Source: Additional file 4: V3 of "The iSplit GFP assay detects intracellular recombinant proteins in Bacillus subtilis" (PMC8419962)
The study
The authors build a two-part GFP reporter for a recombinant protein made inside the bacterium B. subtilis. The target enzyme, E. coli β-glucuronidase, carries the eleventh GFP strand (GUS11); the cell also makes the rest of GFP (the detector), non-fluorescent by itself. Green fluorescence is expected when the two parts assemble.

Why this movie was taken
It is one of four single-cell films comparing strains. Here strain DB430 carries pBS-4nt-GUS11 (constitutive promoter, 4-nucleotide spacer between ribosome binding site and start codon) and pHT01-iSplitGFP (IPTG-inducible detector). One chamber (80 × 90 µm, 0.7 µm high, restricting growth to a monolayer) is perfused with enriched LB, 1 mM IPTG and 1 µM propidium iodide at 30 °C. Merged channels: gray, phase contrast; green, assembled GFP; red, propidium iodide, which enters dead cells. One frame per 10 min; printed clock 00:00 to 17:40 (hh:mm). Scale bar 10 µm.

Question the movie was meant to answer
How do the cells grow and look over time, how is any green signal distributed within and between cells, and do cells die?

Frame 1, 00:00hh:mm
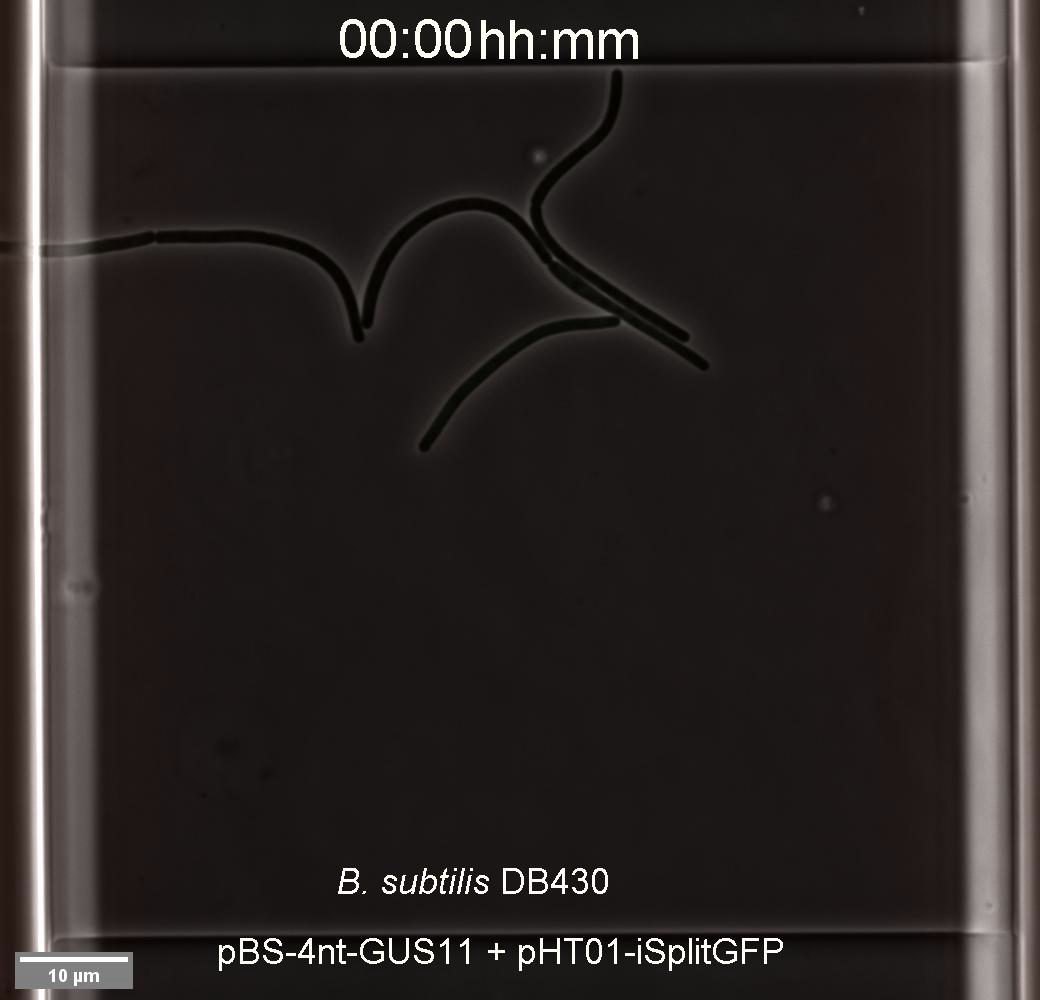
These rod-shaped B. subtilis cells carry both halves of a split reporter. GUS11 is made continuously, its output set partly by how well ribosomes start translation across the 4-nucleotide spacer, whereas the detector (GFP strands 1-10) is made only once IPTG inactivates the LacI repressor. When strand 11 on GUS11 docks into the detector, the barrel closes and the chromophore matures, so fluorescence reports accessible GUS11 plus enough detector, with a delay for synthesis, assembly and oxidation. The film therefore tests whether each cell makes both parts, where assembled GFP sits, and whether this load slows growth or kills cells, which propidium iodide would mark once their membranes fail.

At the start, a handful of long, curved filaments have seeded an almost empty chamber. Smooth stretches of roughly 20 µm are far longer than a typical single rod of a few micrometres, so they are probably chains whose daughters have formed septa but not separated, which phase contrast may not resolve; true filamentation is also possible. A few narrow gaps and sharp kinks mark likely division sites. The cells are uniformly phase-dark and take up no visible propidium iodide, consistent with intact envelopes. None shows clear GFP, as expected if detector induction has only begun.

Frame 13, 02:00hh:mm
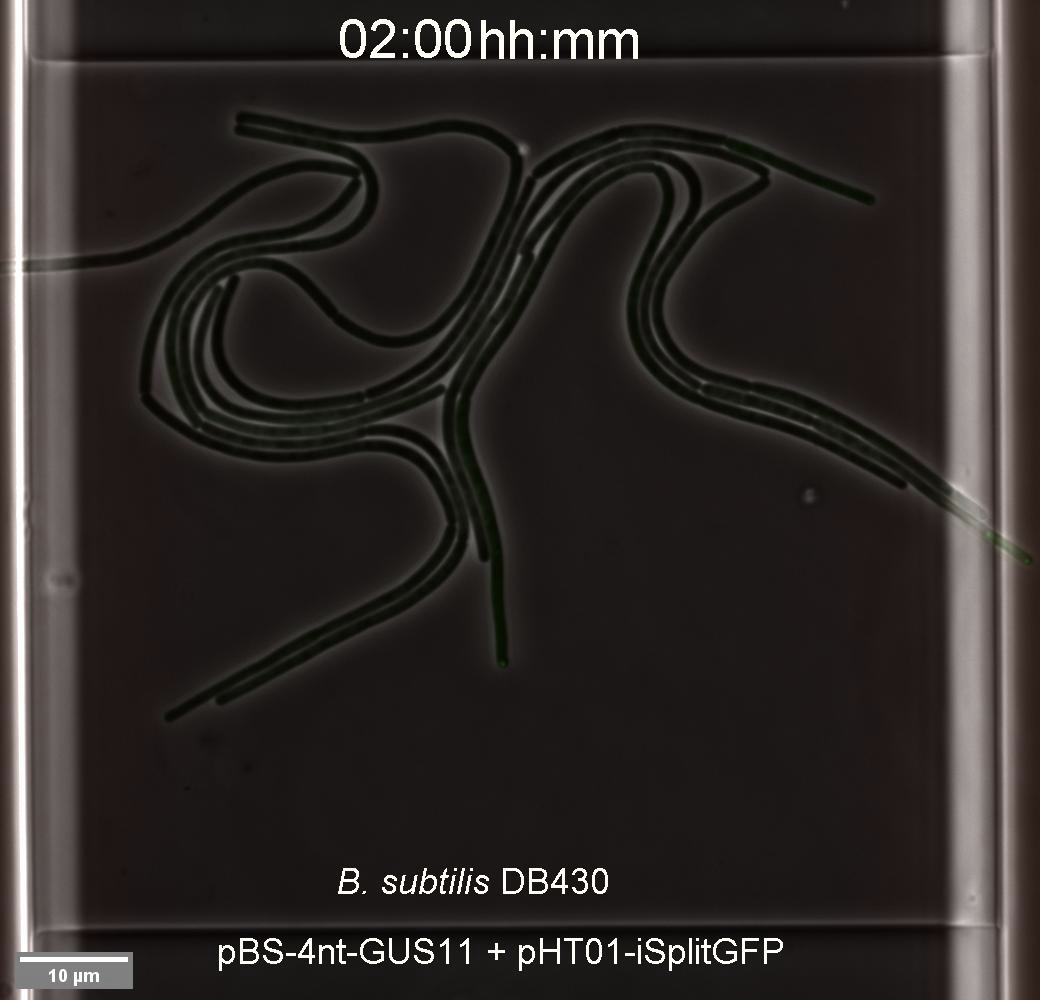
The chains are growing fast, and GUS11 is beginning to assemble with newly induced detector. Total chain area rises fourfold in two hours, about one doubling per hour, so carrying both constructs has not stopped growth. Wall growth along the chains, probably through MreB-guided lateral synthesis, pushes linked cells against drag and one another until they buckle into loops and parallel bundles. Sharp bends later open into paired free poles, as in the hairpin near the upper wall, which favours septated chains whose daughters stay joined over true filamentation.

Faint GFP rises first in the short lower chain, from about 00:20 to 00:40, while the other seeding chain stays at its starting level. By 02:00 several segments carry a weak, mostly diffuse signal, but the typical cell is barely brighter than at 00:00, so its small signal could still be autofluorescence. Differences in induction or plasmid dose could explain the uneven start. A tiny GFP focus at one pole could be an early aggregate, but this is tentative. No cell shows propidium iodide uptake, so envelopes appear intact.

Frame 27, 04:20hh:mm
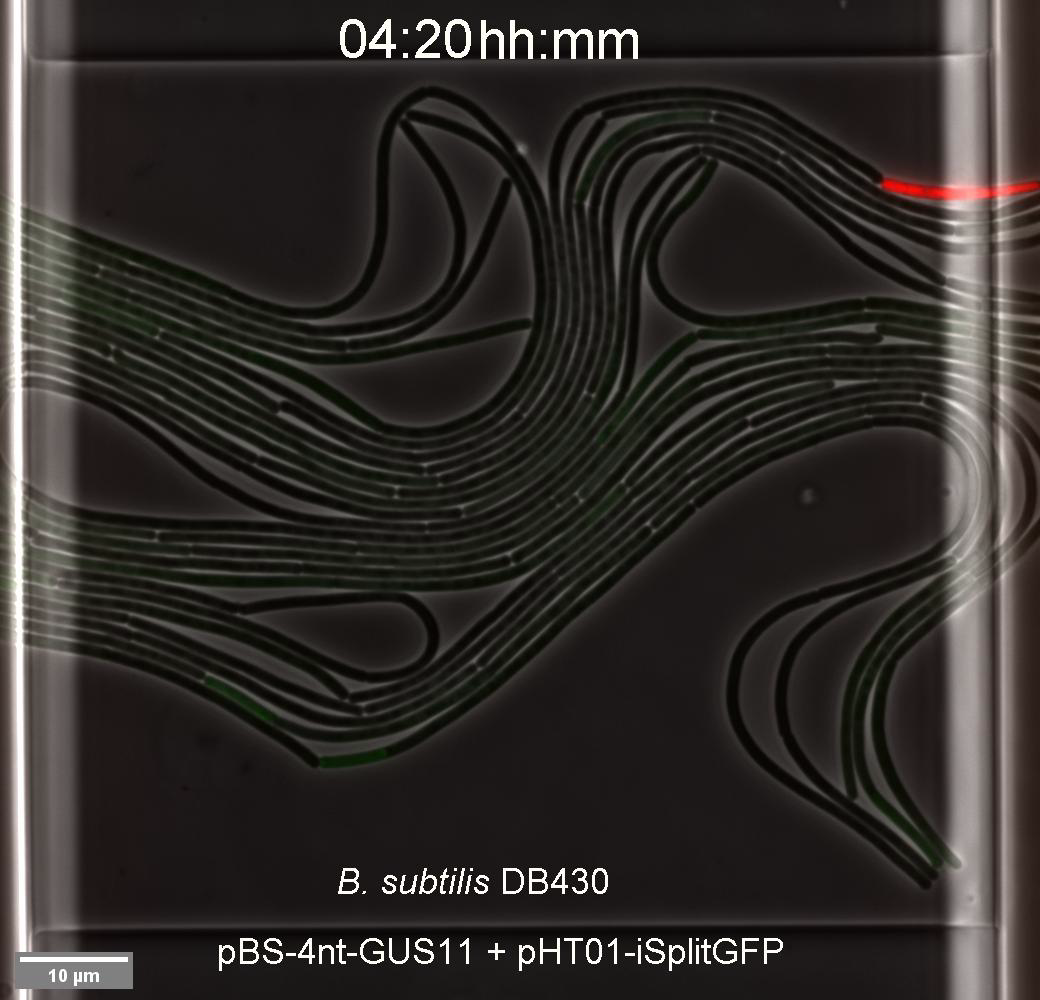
The chains keep elongating and pushing cells out of both open sides, but the first cells have died. Near the upper edge, a chain end that is intact and among the brighter GFP cells at 02:20 fails by 02:30: one stretch becomes a pale ghost with a trace of propidium iodide, probably lysed and emptied, while the terminal segment keeps its GFP and takes up propidium iodide only over the next 20 to 30 minutes. The next segment inward stains faintly from about 03:00 and then abruptly and brightly by 03:40 along about 15 µm, consistent with progressive permeabilisation of a cell that retained its nucleic acids. Living neighbours then push it outward. Autolysis, prophage induction or reporter burden could be responsible; in the companion film of empty-vector cells, segments also stain from about 01:50, so this kind of death does not need the reporter.

Assembled GFP remains low in most cells, probably because growth dilutes it about as fast as it forms. Brighter segments at the lower margin end abruptly, which supports closed septa between linked cells with different reporter content. The polar focus persists at the lower chain's free tip until 04:00, strengthening the aggregate interpretation: in B. subtilis, nucleoid occlusion holds protein aggregates at poles [PMC10536567].

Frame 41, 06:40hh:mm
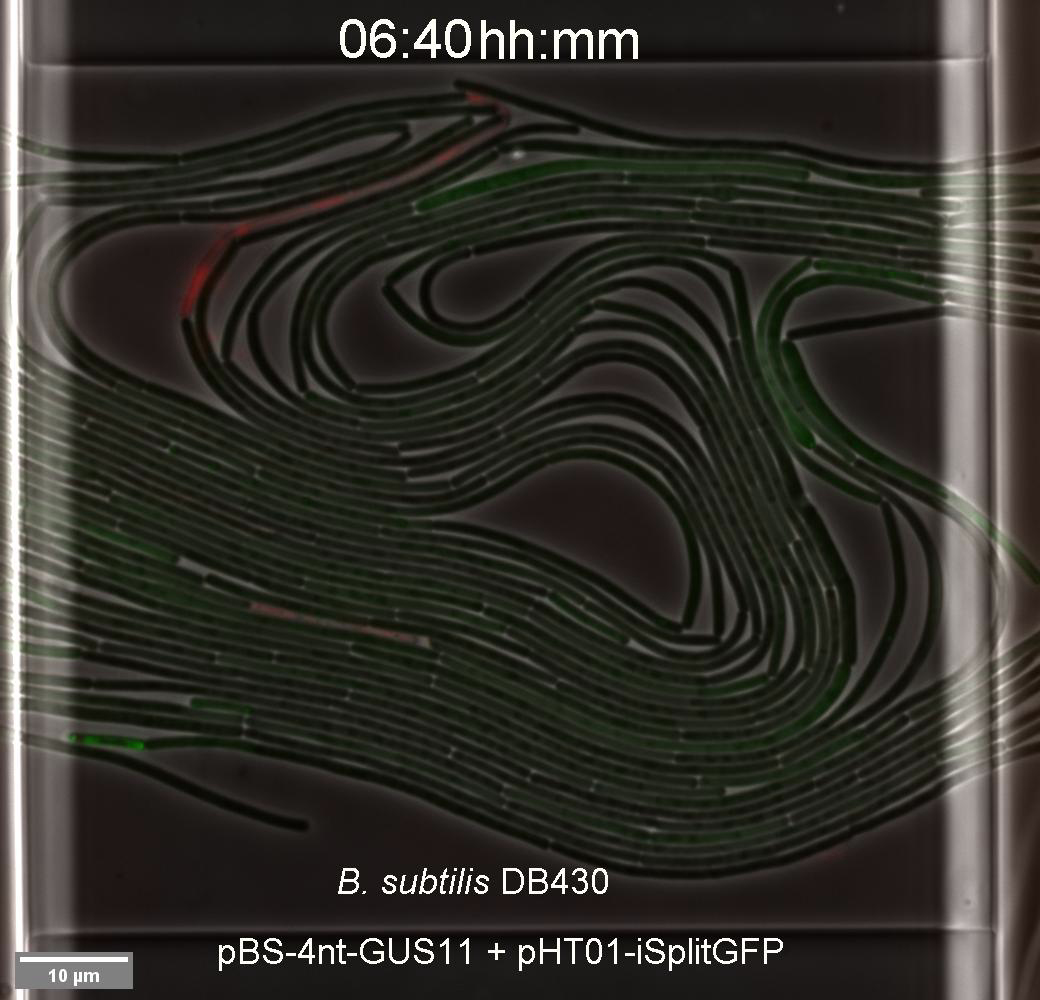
Most chains are still growing vigorously, but a minority of cells has stopped elongating and is filling with assembled GFP. The bright cell at the lower margin stays about 6 µm long throughout. It carries small polar foci on a smooth background from about 05:00, then between 05:30 and 05:40 its GFP abruptly divides into bright clumps with dark intervals, a pattern it keeps to 06:40. Such a fast rearrangement fits GUS11 aggregation or cytoplasmic reorganisation. Near the opposite opening, another GFP-rich cell lengthens little after 05:30 and has a swollen end. Accumulation without dilution is likely in these cells, and heavy expression or aggregation may itself cause the arrest; the order is unresolved. Neither takes up propidium iodide. The rest of the population also begins to brighten from about 06:00 without slowing.

The earlier dead cell is pushed out, but death recurs. By 05:20 a segment of about 16 µm within the dense bundle turns pale and weakly propidium-positive. At 05:50 a chain by one opening becomes a ghost, with a stained cloud beside it, and at 06:00 an upper loop fails with diffuse staining spreading into the gap, extending over about 30 µm by 06:10. These clouds suggest lysed cells releasing nucleic acids. None had conspicuous GFP beforehand, so assembled reporter alone does not predict death. Linked deaths could reflect shared lineage, local autolysis or bending stress.

Growth against confinement meanwhile folds the chains into tighter, nearly chamber-filling bundles.

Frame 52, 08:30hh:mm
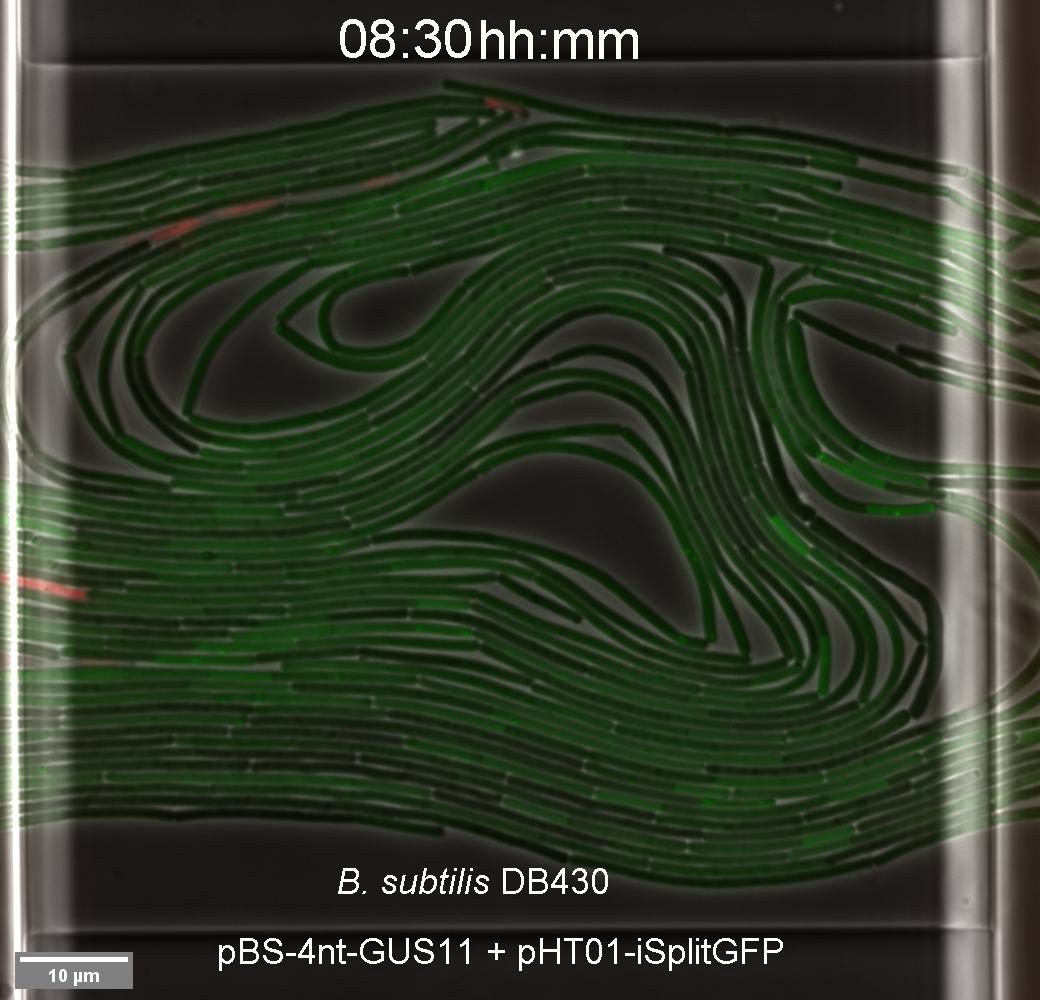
Nearly the whole population fills with assembled GFP and then slows its growth, in that order. Mean GFP in the cells roughly doubles between 06:30 and 07:20, while chains still push outward at their earlier pace until about 07:10. Movement then falls about fivefold by 07:30 and barely resumes until 08:10, with modest movement by 08:30, as GFP climbs more gently. Lost dilution therefore cannot start this rise: GUS11 and detector must be made, assembled or matured faster while cells are still growing, and slower dilution can only add to it later. The order makes reporter load a possible cause of the slowdown, though nutrient or oxygen limits in the crowded chamber could produce both. In the companion films, empty-vector and sfGFP-producing cells keep moving through this period, even where sfGFP cells pack the chamber as tightly, whereas the 8-nucleotide strain also stalls after its GFP rises. That favours the split-reporter load over crowding, but it rests on one chamber per strain. Continued GFP maturation implies that oxygen is not exhausted.

GFP fills most cells diffusely, yet bright and dim segments still abut, so content differs across septa.

Death stays local. In the near-stationary bundle, a GFP-poor segment by the opening stains strongly with propidium iodide between 08:00 and 08:10, again without high GFP beforehand. The dead upper segments fade and break up, probably as nucleic acids degrade or leak out.

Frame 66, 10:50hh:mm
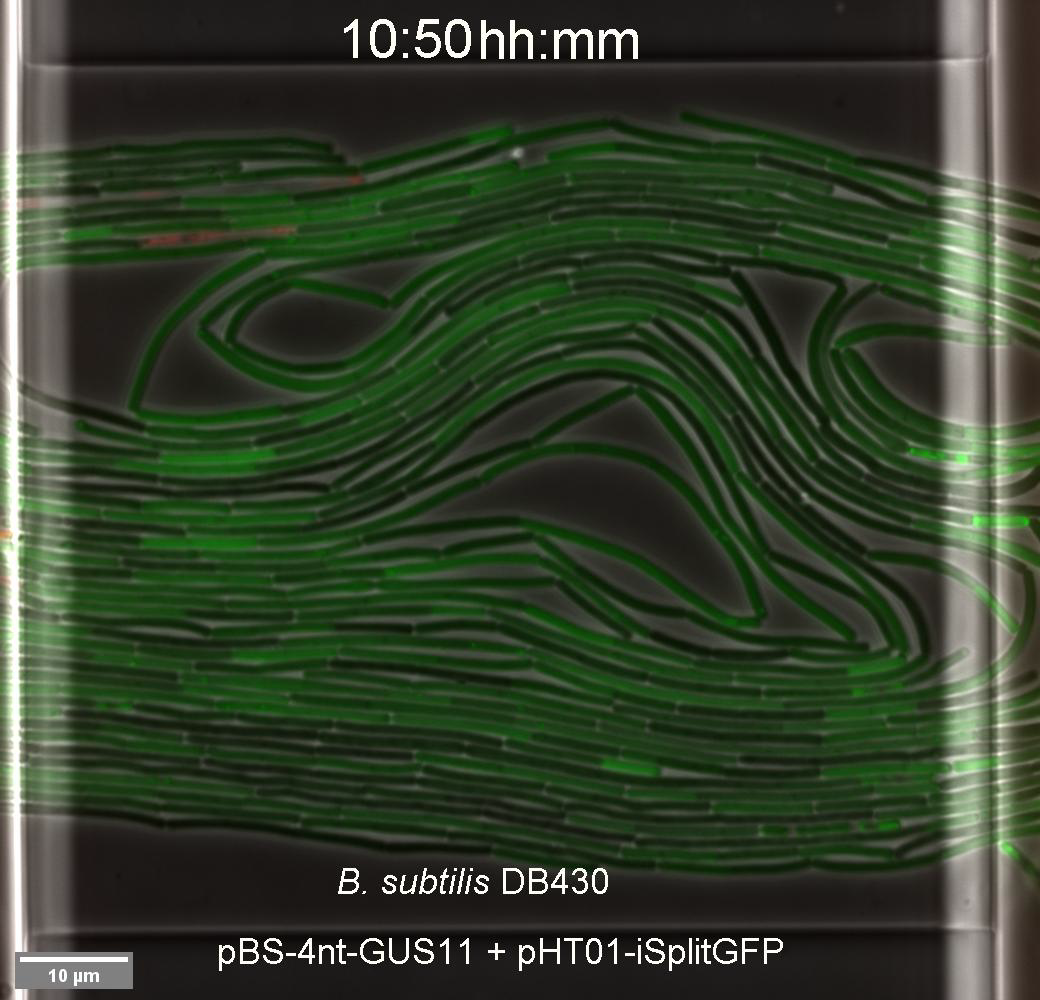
The population creeps outward, is abruptly shifted once, then nearly stalls with assembled GFP still rising. Chains move modestly until 09:00; between 09:00 and 09:10 loops are carried out through the openings, dead debris at the upper edge is displaced and the bundle loosens, and within 20 minutes movement is as slow as before. So brief a step looks like a jam giving way or a pulse of flow rather than renewed growth; in the companion empty-vector film the chamber is flushed almost empty in the same interval, which favours flow if the chambers were perfused together. From then to 10:50 net elongation is very low. Crowding now looks less sufficient as the cause: gaps have opened without renewed growth, so nutrient limitation, stationary-phase entry or expression load are likelier.

GFP diverges further, with bright segments abutting nearly dark ones. Slow dilution alone would not produce this; cells probably differ in plasmid dose or remaining synthesis. Near one opening, a smooth, swollen cell of about 5 µm brightens without lengthening, already before it reaches the glare at the chamber edge. Its neighbour holds GFP in clumps, and distinct foci appear in a lower chain, suggesting aggregated GUS11 that still exposes strand 11.

An approximately 15 µm stretch of the upper bundle becomes propidium-positive between 09:20 and 09:40, then fades in place, probably through nucleic acid loss. The bright cells remain unstained.

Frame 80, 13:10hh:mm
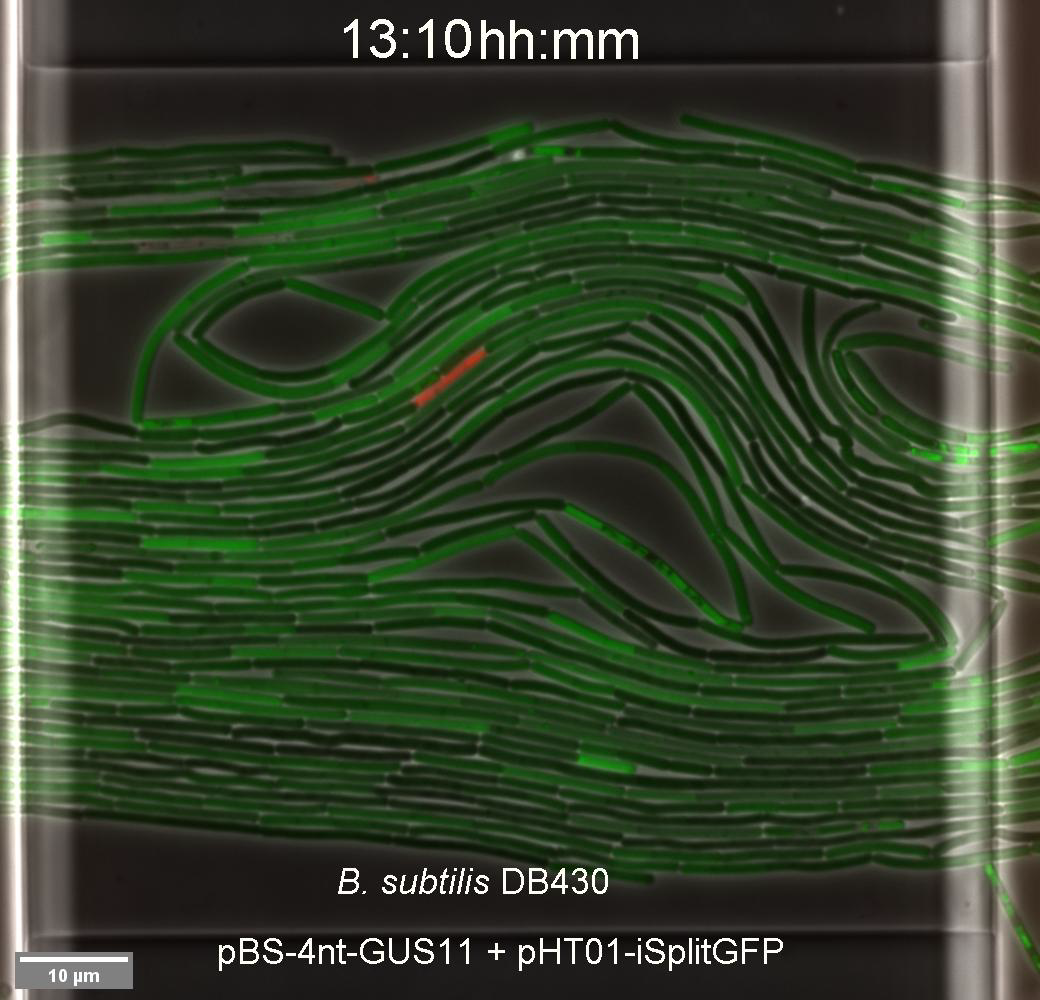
Growth has nearly stopped and GFP levels off from about 12:00, but protein handling and envelope integrity still change in individual cells. With no further net accumulation, assembly has probably run down along with synthesis, or is balanced by loss. A GFP-rich cell in the lower bundle stays about 5 µm long while sliding roughly 2 µm, so some linked cells probably still elongate and push. Loops at one opening straighten or detach, exposing new free ends; separation at septa, helped by autolysins or flow, is likely.

The clearest shift is a switch from diffuse to blocky GFP. It appears by 12:10 in a cell at a kink bordering the upper gap, and then in a chain inside the central gap, which is smooth at 12:30 and divided into brighter blocks with dark intervals by 12:40, along almost 20 µm by 12:50. Like the cell at the lower margin that clumped around 05:40, it changes between two frames. Such an abrupt change suggests GUS11 aggregation or cytoplasmic reorganisation, such as exclusion from condensed nucleoids, rather than synthesis alone. Without propidium uptake, gross membrane failure is not evident.

An approximately 8 µm segment of the middle bundle stains weakly by 12:50 and strongly by 13:00, while adjoining cells remain unstained. It was not conspicuously GFP-rich beforehand, so high reporter content still does not predict death. Older dead segments keep fading.

